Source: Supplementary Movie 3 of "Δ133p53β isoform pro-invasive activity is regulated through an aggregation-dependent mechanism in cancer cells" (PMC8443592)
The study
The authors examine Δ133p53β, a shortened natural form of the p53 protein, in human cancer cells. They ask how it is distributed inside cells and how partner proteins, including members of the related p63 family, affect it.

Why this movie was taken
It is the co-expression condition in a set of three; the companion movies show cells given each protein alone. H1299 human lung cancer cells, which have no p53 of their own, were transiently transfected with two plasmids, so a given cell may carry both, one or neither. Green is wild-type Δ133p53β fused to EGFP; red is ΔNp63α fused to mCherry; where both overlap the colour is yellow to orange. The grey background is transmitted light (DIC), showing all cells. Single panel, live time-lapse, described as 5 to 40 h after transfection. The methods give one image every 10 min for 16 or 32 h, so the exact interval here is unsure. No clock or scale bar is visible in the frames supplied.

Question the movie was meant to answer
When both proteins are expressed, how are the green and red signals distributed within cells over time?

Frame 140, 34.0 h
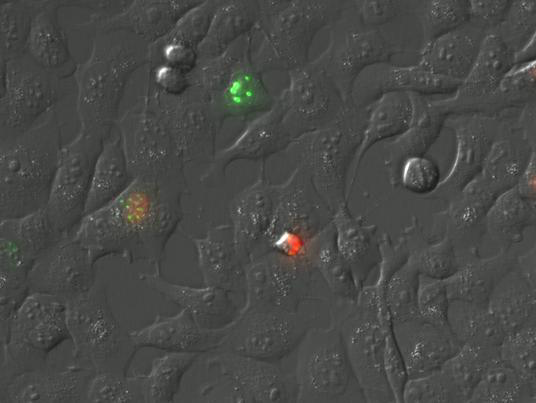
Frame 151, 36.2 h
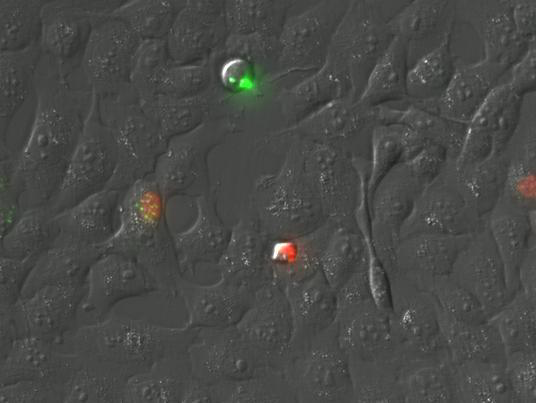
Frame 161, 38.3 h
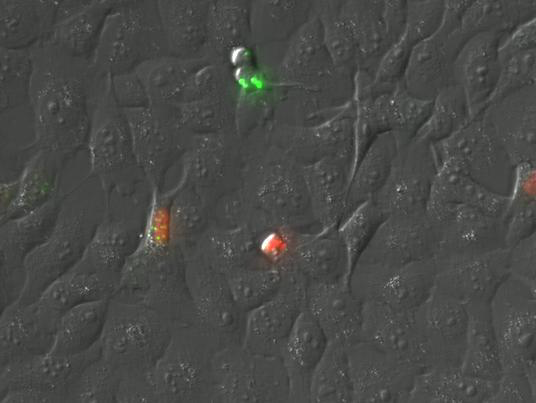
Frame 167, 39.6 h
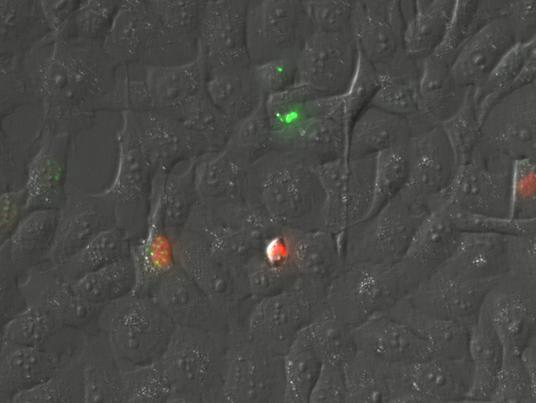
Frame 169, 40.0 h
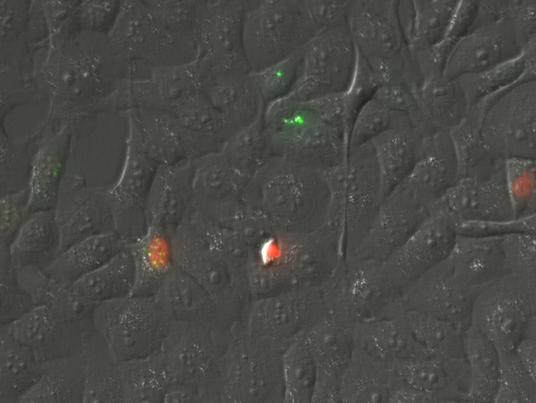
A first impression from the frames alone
Δ133p53β bodies survive mitosis and go almost entirely to one daughter. The cell rounds with its bodies intact. One large mass sits against one side of the sphere for about two hours and then ends up, with nearly all the EGFP, in the daughter on that side; the sister keeps one small spot. Both daughters re-spread. Large assemblies with no spindle attachment would be expected to partition by position. The inference is that this p53 isoform's dose and activity could differ sharply between sisters after a single division.

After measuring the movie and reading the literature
Protein clumps go mostly to one daughter cell
In the one division of its kind seen, a cancer cell with bright clumps of a shortened p53 protein stayed rounded longer than nine neighbours and passed over nine tenths of the visible clump signal to one daughter, whose signal then fell for a reason that is not settled.

What cannot be tested comes first. This is one division (1 of 1 scorable), in one focal plane, with no chromatin, spindle-pole or vimentin marker, no dividing EGFP-only control and no activity readout. Cause and frequency are therefore open.

The event itself is real. A cell with several bright Δ133p53β-EGFP bodies and almost no red signal rounds at frame 146, keeps its bodies and splits at frame 158. One dominant mass with one or two satellites lies toward the lower right for about two hours; the bodies are close together just before the split. The lower-right daughter receives nearly all of them. Her sister has one spot, still single after she flattens, so hidden bodies are unlikely.

The heir holds 92-93% of the pair's green signal at frames 162-165, probably a minimum because the bright bodies clip. The first reader's description stands, except that several bodies, not one mass, were inherited.

Two further measurements bear on meaning. The cell stayed round about 150 minutes, longer than all nine non-fluorescent neighbours scored (37-62 minutes). Then the heir's signal fell about 60% from frame 163 to 169 while the sister and a co-expressing cell stayed level. Against reading this as clearance, the same cell's summed green rose by about a third merely on rounding, so shape and height can move it. I give loss and geometry equal odds. Either way the measured ratio narrowed from about 13:1 to about 6:1, which weakens a lasting dose difference.

The simplest account is position: a few large bodies, mostly on one side of the division plane, split unequally. Gathering at a spindle pole is a real rival. No other opened movie gave a scorable case (0 in five), though Movie 5 was thinly sampled and Movie 12 not viewed.

I found no mention of division in the paper's text, peer review or supplement searches, nor in Figs 1 and 4; Figs 2, 3, 5, 6 and 7 were not opened. The nearest work, PMC1750924, already shows one-sided inheritance of aggregates in dividing human cells and mitotic delay with scattered inclusions; PMC12143881 shows clearance at mitotic exit. What is left as new is a single example in a p53 isoform. Many divisions with z-stacks, a chromatin marker and an EGFP-only control would be needed to say more.

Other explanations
(a) Spindle-pole or aggresome-type inheritance: about 25%. FOR: bodies gather on one side; PMC1750924 shows this for aggresomes. AGAINST: satellites remain separate, and rounding is long whereas their aggresome cells were not delayed. No marker.
(b) Sister's bodies out of focus: under 5%. FOR: she is a blurred high sphere at 158-160. AGAINST: seven later frames, flattened, show one spot at a level total.
(c) Saturation or display artefact: under 5%. Clipping lowers the heir's value, so it would hide inequality.
(d) For the late fall, true loss about 50%, shape/height/focus about 50%. FOR loss: bodies stay sharp while area falls from about 810 to 246 px, sister and co-expressing cell are level. AGAINST: the same cell's sum moved by about a third with rounding, single plane, slight loss of DIC sharpness.
(e) Long rounding due to overexpression, transfection or light rather than bodies: cannot tell. No expressing cell without bodies was scored in division.

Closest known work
PMC1750924 (passages opened), nearest: huntingtin polyglutamine aggresomes persist through mitosis and pass to one daughter; cells with scattered multiple inclusions are delayed (550 ± 50 min). SAME: persistence, one-sided inheritance, delay with multiple inclusions. DIFFERENT: other protein and cells; their delayed example gave inclusions to both daughters.
PMC12143881 (passages opened): ER luciferase aggregates are cleared through mitosis to early G1. SAME: signal falls after division. DIFFERENT: here bodies survive telophase and the fall is in one heir, unproven as clearance.
PMC7658978 (abstract only): vimentin and asymmetric partitioning of aggregates.
Left as new: only that Δ133p53β bodies can do this, in one cell.

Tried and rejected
A neighbouring flat cell owning the bodies: rejected, they lie in the rounding cell at frames 144-147. Three-way division from lobes at 158-159: rejected on enlarged DIC. Repeated or spliced frames: none. Field-wide bleaching or lamp drop: rejected by the level co-expressing cell. Second division at the left edge: two dim cells late, but no division seen. Automatic rounding tracks were too noisy; times were read from montages. The rounding track at (250,232) is a shrunken cell that did not divide and was not counted.

